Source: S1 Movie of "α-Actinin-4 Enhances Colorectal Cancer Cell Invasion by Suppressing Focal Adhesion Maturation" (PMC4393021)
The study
The authors compare two non-muscle isoforms of the actin crosslinker alpha-actinin, ACTN1 and ACTN4, in human colorectal cancer cells, changing their levels and examining focal adhesions, stress fibres and invasion.

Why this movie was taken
It is the control of a set of three, the other two showing cells expressing ACTN1-mCherry or ACTN4-mCherry. A DLD-1 colorectal cancer cell was transfected with GFP-vinculin, which marks focal adhesions, together with mCherry alone (not shown in the movie). Cells were re-plated on Matrigel-coated glass-bottom dishes and filmed about 16 h later by TIRF microscopy, which shows fluorescence close to the glass. Single panel, GFP-vinculin only; the grey scale appears inverted, so dark means more signal (inferred from the frames). One frame per minute; the printed clock is h:min and runs from 00:00 to 01:40. No scale bar is shown.

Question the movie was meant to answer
How do vinculin-marked focal adhesions behave over time in a control cell, and how long do individual adhesions last?

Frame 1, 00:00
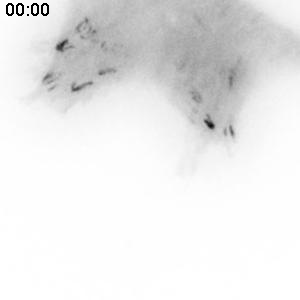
The DLD-1 cell grips Matrigel through focal adhesions, where integrins bind matrix proteins such as laminin outside and connect through talin to actin inside. From other work, actomyosin pull exposes binding sites in talin that recruit vinculin, which reinforces the link to actin; alpha-actinin crosslinks the filaments arriving there. Adhesions must assemble, bear load and disassemble for the cell to move, so GFP-vinculin arriving and leaving reports their lifetime. This cell carries mCherry alone and sets the baseline against which extra ACTN1 or ACTN4 can be judged.

About 16 h after plating, the cell is attached through two protrusions separated by a concave, almost adhesion-free edge, which suggests tension held between two anchored regions. Vinculin is concentrated in a few plaques near the protrusion margins: the narrower protrusion has one dense plaque and a pair of slim streaks at its tip, while the broader one has several elongated adhesions along its edges. Fainter patches and ring-like outlines lie farther back and could be adhesions being dismantled or a different vinculin-rimmed structure. The diffuse signal is probably unbound cytosolic vinculin. Faint threads beyond the tips may be retraction fibres or filopodia. One frame cannot tell which adhesions are growing or dissolving.

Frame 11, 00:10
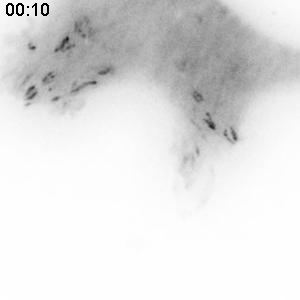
The cell is extending both protrusions and anchoring the new ground with fresh adhesions. At the broader one, the margin moves outward and vinculin gathers ahead of the old outer cluster: a faint spot at 00:03 becomes dense parallel streaks by 00:10, while a separate adhesion appears farther along the margin by 00:05. Probably, actin polymerisation pushes the membrane forward, then actomyosin pull on newly engaged integrins recruits vinculin and elongates the contacts along the force. The margin opposite the protrusions already draws in between 00:00 and about 00:04, then holds, so the cell begins to pull up its rear while it probes ahead.

Just behind the new streaks, the older cluster thins and a neighbouring streak shrinks to a dot, consistent with disassembly as load shifts forward. The long adhesions beside the concave edge persist, so lifetimes already differ within one cell. In the narrower protrusion, an inner streak fades within about two minutes, though lifting from the glass could also explain this. The densest tip plaque only begins to weaken by 00:10, and the ring-like patch behind it stays in place.

The faint projections beyond that tip now spread farther out and carry vinculin patches, making purely retraction fibres less likely than active protrusion.

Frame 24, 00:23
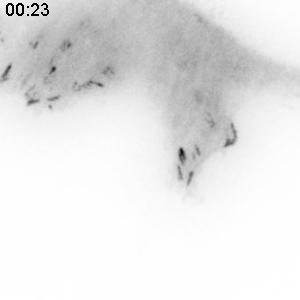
The cell has turned the narrower protrusion's probing extension into an anchored tip and is releasing much of the grip behind it. The faint vinculin patches out there condense into slim streaks by 00:12; one thickens into the densest plaque by about 00:21, and two more form farther out between about 00:11 and 00:19. Their alignment with the protrusion suggests growth under actomyosin pull. Opposite the protrusions, the rear margin resumes a slow retraction from about 00:13.

The former main plaque thins steadily from about 00:12 to a remnant, which suggests dismantling. The ring-like patch behind it loses about half its contrast but remains at the same spot, so that site is weakened rather than given up. Bleaching cannot explain these losses, since neighbours brighten. The corner pair persists, joining into a hook as the edge between it and the new tip becomes concave, probably under tension.

In the broader protrusion, the innermost cluster disperses, but the older outer cluster that had thinned gathers a dense spot from about 00:20, so a fading adhesion can reload. A long streak appears at the far margin by 00:18, and the outer parallel streaks give way to contacts lying more along the edge, perhaps tracking redirected force.

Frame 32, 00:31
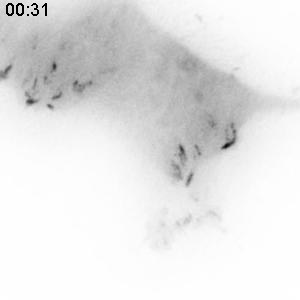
The cell is hauling its rear forward while probing new ground ahead. The margin opposite the protrusions retracts towards them, fastest after about 00:27, and the side extension narrows to a thin tail. Small vinculin-bearing remnants remain outside, one at the margin's former position, suggesting that rear attachments ripped or were left on the Matrigel. Actomyosin contraction probably drives this. The once-concave front fills with diffuse vinculin, consistent with the cell body advancing between its anchors.

Beyond the narrower tip, a thin sheet or set of filopodia spreads from 00:24 and gathers faint vinculin patches by 00:31, repeating the earlier probe-and-anchor pattern, though these contacts are not yet mature. Behind it, the densest plaque weakens from about 00:26 and a neighbouring streak becomes diffuse, while the foremost streak persists and the corner hook strengthens at one end.

The long adhesions beside the concave front now break up from their inner end, so their earlier persistence was only temporary; the inner patches of the broader protrusion fade too.

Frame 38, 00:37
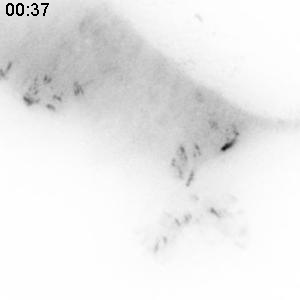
The cell is turning its exploratory front into grip while its rear keeps sliding in. Beyond the narrower tip, vinculin in the faint patches condenses from about 00:33 into short, separate streaks, so the contacts called immature at 00:31 are now maturing, probably as actomyosin pulls on them. A second arm spreads sideways from about 00:33, making the thin front a fork; its vinculin is still sparse.

The rear margin retracts steadily, and the tail swings towards the front. A faint vinculin patch stays fixed to the substrate until the margin reaches it around 00:35, then almost disappears, leaving only faint traces outside the cell. That fits weak rear adhesions being dismantled or torn away as the edge passes.

Between these zones, the tip's older plaques fragment, and the corner hook's tailward arm breaks into dots while its outer end stays dense, perhaps because it still bears load. In the broader protrusion, an inner streak fades out by about 00:36.

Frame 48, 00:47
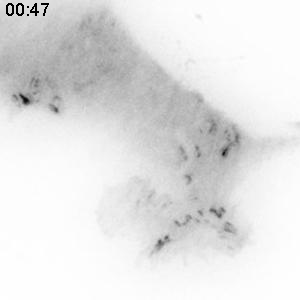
The cell has turned the forked probe into a working front and is moving its body onto it. The short contacts across the fork stay almost fixed on the Matrigel while gaining vinculin, most clearly from 00:40 to 00:44, and form an arc of stronger adhesions. Diffuse vinculin then fills the neck between this arc and the former tip by about 00:44, suggesting that cytoplasm advances, or the membrane settles closer to the glass, once grip is secured.

From about 00:41, a thin sheet spreads sideways from the arc towards the broader protrusion, probably a lamellipodium pushed by branched actin. Faint patches appear inside it by 00:47, repeating the probe-then-anchor order.

Behind, the former tip's foremost streak weakens until about 00:45, then shortens and starts to regain vinculin, so after some 35 minutes it is remodelling rather than gone. The corner hook remodels too: its outer end weakens and turns towards the new front while its tailward arm regains vinculin. The broader protrusion concentrates vinculin in two marginal plaques as its far-edge streak goes and its inner contacts fade.

The rear margin pauses from about 00:38 to 00:44, then draws in again until it meets the old ring-like patch. That patch has stayed in place, faint, since 00:00, and the margin bulges around it by 00:47, suggesting the membrane is still held there.

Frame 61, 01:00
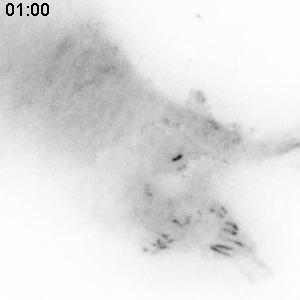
The cell shifts its grip to the fork and gives up its two older anchorages. In the broader protrusion, one marginal plaque disperses by about 00:51; the other gives way to two streaks lying farther outward by 00:54, which fade and are gone from view by 01:00. The corner hook survives until 00:51 but collapses within about five minutes; disassembly or membrane lifting could explain this. The rear stops retracting at about 00:52, leaving a small lobe outside its margin at the old ring patch, probably a retained attachment, and membrane fills back towards it by 00:59.

In the fork's outer arm, short contacts lengthen into parallel streaks from 00:49, joined by new ones, while a thin extension pushes beyond them. Their shared alignment suggests actomyosin pull. The arc's opposite end breaks into dots.

The lamellipodial sheet spreads outward until about 00:51, but its outer patches weaken. Its inner edge meanwhile advances as a sharp rim across the body's footprint until about 00:57, and the body dims in a band just ahead, so the sheet probably slides beneath the body and props it off the glass. The former tip's foremost contact, dense again from 00:48 to 00:51, disperses as the rim reaches it, after about 40 minutes. New spots form just behind the rim from about 00:53, and one becomes a dense streak by 00:58. Adhesions therefore mature in this inward-facing part of the sheet even as its outer part withdraws.

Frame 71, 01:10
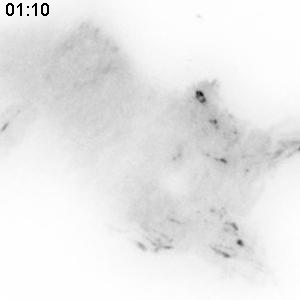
The cell stops abandoning its rear and grips there again, while also spreading between the tail and the fork. The small lobe outside the rear margin gains vinculin roughly fourfold between 01:00 and 01:03 and becomes a dense, pale-centred plaque. It lies where a ring-shaped patch has been since 00:00, so the cell is reloading an old foothold rather than founding a new one, perhaps because rising tension recruits vinculin; its ring form could also indicate a podosome-like structure. Nearby, the site of the narrower protrusion's first dense plaque, faint for most of an hour, gains vinculin too. Thin membrane extends around the ring from about 01:07.

The dense neck streak fades from 01:03 to faint remnants by 01:10, having been visible for about 17 minutes and dense for only six or so. Close by, edge streaks strengthen from 01:05 as a thin sheet, probably a lamellipodium, fills the concavity towards the tail, which broadens and gains streaks.

In the fork, the parallel streaks thin while one of them, present since about 00:55, condenses into a compact plaque. On the far side of the body, a new streak appears by 01:08–01:10, if that edge belongs to this cell.

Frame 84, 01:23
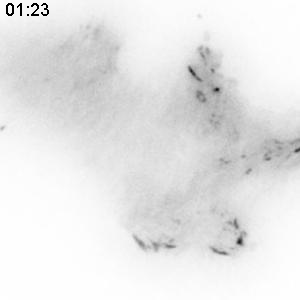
The cell turns its former rear into a protruding front, using the same probe-then-anchor sequence as the earlier tips. Membrane pushes beyond the ring-shaped plaque, and a faint vinculin streak ahead of it at 01:12 is dense by 01:14 and stays in place through 01:23. The streak begins within a few pixels' width of the faint trace left when the rear margin passed at about 00:35, which may mean that leftover material favours attachment. A spot beside it grows into a compact plaque, and a second sheet, visible by 01:19, carries new patches at its tip by 01:23.

Behind these contacts, the ring plaque pales to a hollow outline, mostly between 01:15 and 01:21, without moving. This favours gradual vinculin loss over tearing: load has probably passed to the newer contacts, but the foothold itself is kept, as it was when it paled before. Contacts along the neighbouring edge fade too, while the tail's streaks strengthen.

The fork stops advancing: its thin outer extension withdraws by about 01:19, and the edge towards the tail retracts. Its remaining adhesions align more along the margin, perhaps because tension now runs along a contracting edge, yet the compact plaque endures. With three anchored regions, the cell probably pulls against itself rather than travelling one way.

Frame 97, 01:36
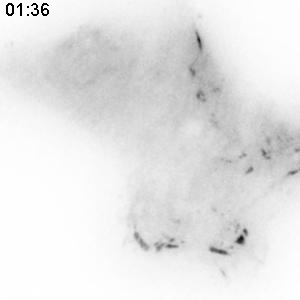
The cell consolidates its former rear into a single pointed anchor and draws its body up behind it. Of the two tip patches seen at 01:23, one strengthens almost in place while its partner fades by about 01:30; the survivor becomes one long, dense streak by 01:34, while the neighbouring side sheet withdraws. Actomyosin pull along the narrowing tip probably lengthens this contact. Diffuse vinculin fills the concavity beside it, consistent with the body spreading forward or settling closer to the glass, and the opposite body margin retracts.

Behind the new anchor, the streak formed around 01:12 shrinks from about 01:25 to a short contact, still present after some 25 minutes, and the compact spot weakens. The ring plaque remains in place and regains vinculin on one side, so this foothold is loading again after paling once more.

The tail broadens from about 01:32, with contacts reorganising. In the fork, the compact plaque and marginal streaks persist or strengthen while inner contacts disperse; a faint vinculin-bearing projection beyond them suggests renewed probing.

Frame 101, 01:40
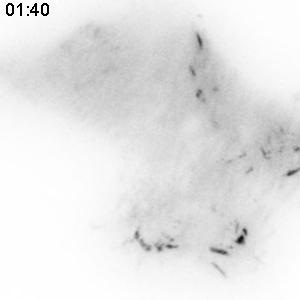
The cell anchors its renewed probe beyond the fork while still held at three regions. The faint vinculin spot noted there at 01:36 lengthens over four minutes into a slender streak, about twice as long, growing mainly back towards the cell body while its outer end stays put, as expected if actomyosin pulls on a newly engaged contact. The compact plaque and marginal streak behind it barely change, so the new grip has not yet replaced the old one. At the fork's other arm, the outer streak divides into smaller contacts.

In the tail, the marginal streak gains vinculin while smaller contacts towards the body fade, perhaps because load concentrates at the edge. The pointed anchor persists. Behind it, the short contact left from the 01:12 streak dims, then sharpens by 01:40, nearly half an hour after it formed.

The ring plaque also remains, at a site that has carried vinculin since 00:00. In this control cell, vinculin contacts last from a few minutes to some 40 minutes, and at least one foothold, repeatedly paling and reloading, spans the whole recording.

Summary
The DLD-1 cell moves by making, loading and releasing integrin contacts that vinculin links to actin. Thin membrane repeatedly probes first; faint vinculin patches then either condense into streaks, probably under actomyosin pull, or fade. From 00:00 to 00:23 the cell extends two protrusions and replaces the narrower one's densest plaque with contacts farther out. Its rear draws in from the start, fastest from about 00:27 to 00:38, and stops near 00:52. New probing beyond the narrower protrusion matures into a forked front (00:31–00:47), where diffuse vinculin follows the new grip; a sheet from the fork then probably slides beneath the body. By 01:00 the broader protrusion's adhesions have gone and the corner hook has collapsed. The old rear then reverses role: a ring-shaped foothold present since 00:00 reloads by 01:03, membrane pushes past it, and one long streak forms at its tip by 01:34. At 01:40 the cell is held at the fork, tail and former rear, with a fresh streak beyond the fork. It has relocated its anchorage, but ends pulling in several directions rather than migrating steadily.

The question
The movie answers how adhesions behave clearly for this one cell, and how long they last only partly. Adhesions appear at advancing edges, strengthen over a few minutes, stay nearly fixed to the Matrigel, then fade, fragment or reload (00:31–00:47; 01:00–01:40). The neck streak is visible for about 17 minutes (00:53–01:10) and the former tip's foremost contact for about 40 (00:11–00:52), with one dip and recovery. The corner hook persists, remodelling, from 00:00 to after 00:51. The fork's compact plaque, traceable to about 00:55, reaches 45 minutes and the ring site the full 100, both still present at 01:40. Because contacts can pale and regain vinculin in place, a single threshold could split one adhesion into several short lives. Adhesions present at the start or end give only minimum lifetimes, and splitting, merging and membrane lifting blur others. One cell per condition cannot show an ACTN effect.

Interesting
1. The cell reuses old footholds. The ring patch of 00:00 shifts by less than its own width, fades, is bared by the retreating rear at about 00:50 and reloads by 01:03; the narrower protrusion's first plaque also leaves a faint site that regains vinculin by 01:10. Confidence in the persistence is high; its cause is unknown. Integrins or talin may stay clustered there, or the matrix may be altered. Imaging integrin and talin with vinculin would separate these.

2. The cell may also return to its own trail. The 01:12 streak begins beside a trace left at about 00:35, and the pointed anchor heads towards a fixed speck left near 00:28. MDCK cells leave matrix footprints that later guide them (PMC8257581), but coincidence is possible here; confidence is low. Similar specks stay behind in both companion movies. Many re-extensions scored against remnant positions would test this.

3. The ring's identity is uncertain: a hollowing focal adhesion or a podosome-like structure. Its persistence at one site fits a single podosome poorly, since these usually turn over in minutes. An actin core, TKS5 or cortactin, and local matrix degradation would favour the latter.

4. Vinculin density predicts lifetime poorly: the dense neck streak vanishes within minutes, while the faint ring site endures. Load or position may matter more; vinculin tension has been linked to adhesion size and lifetime (PMC4491829). Confidence is moderate, from few adhesions. A vinculin tension sensor with mild myosin inhibition would test it.

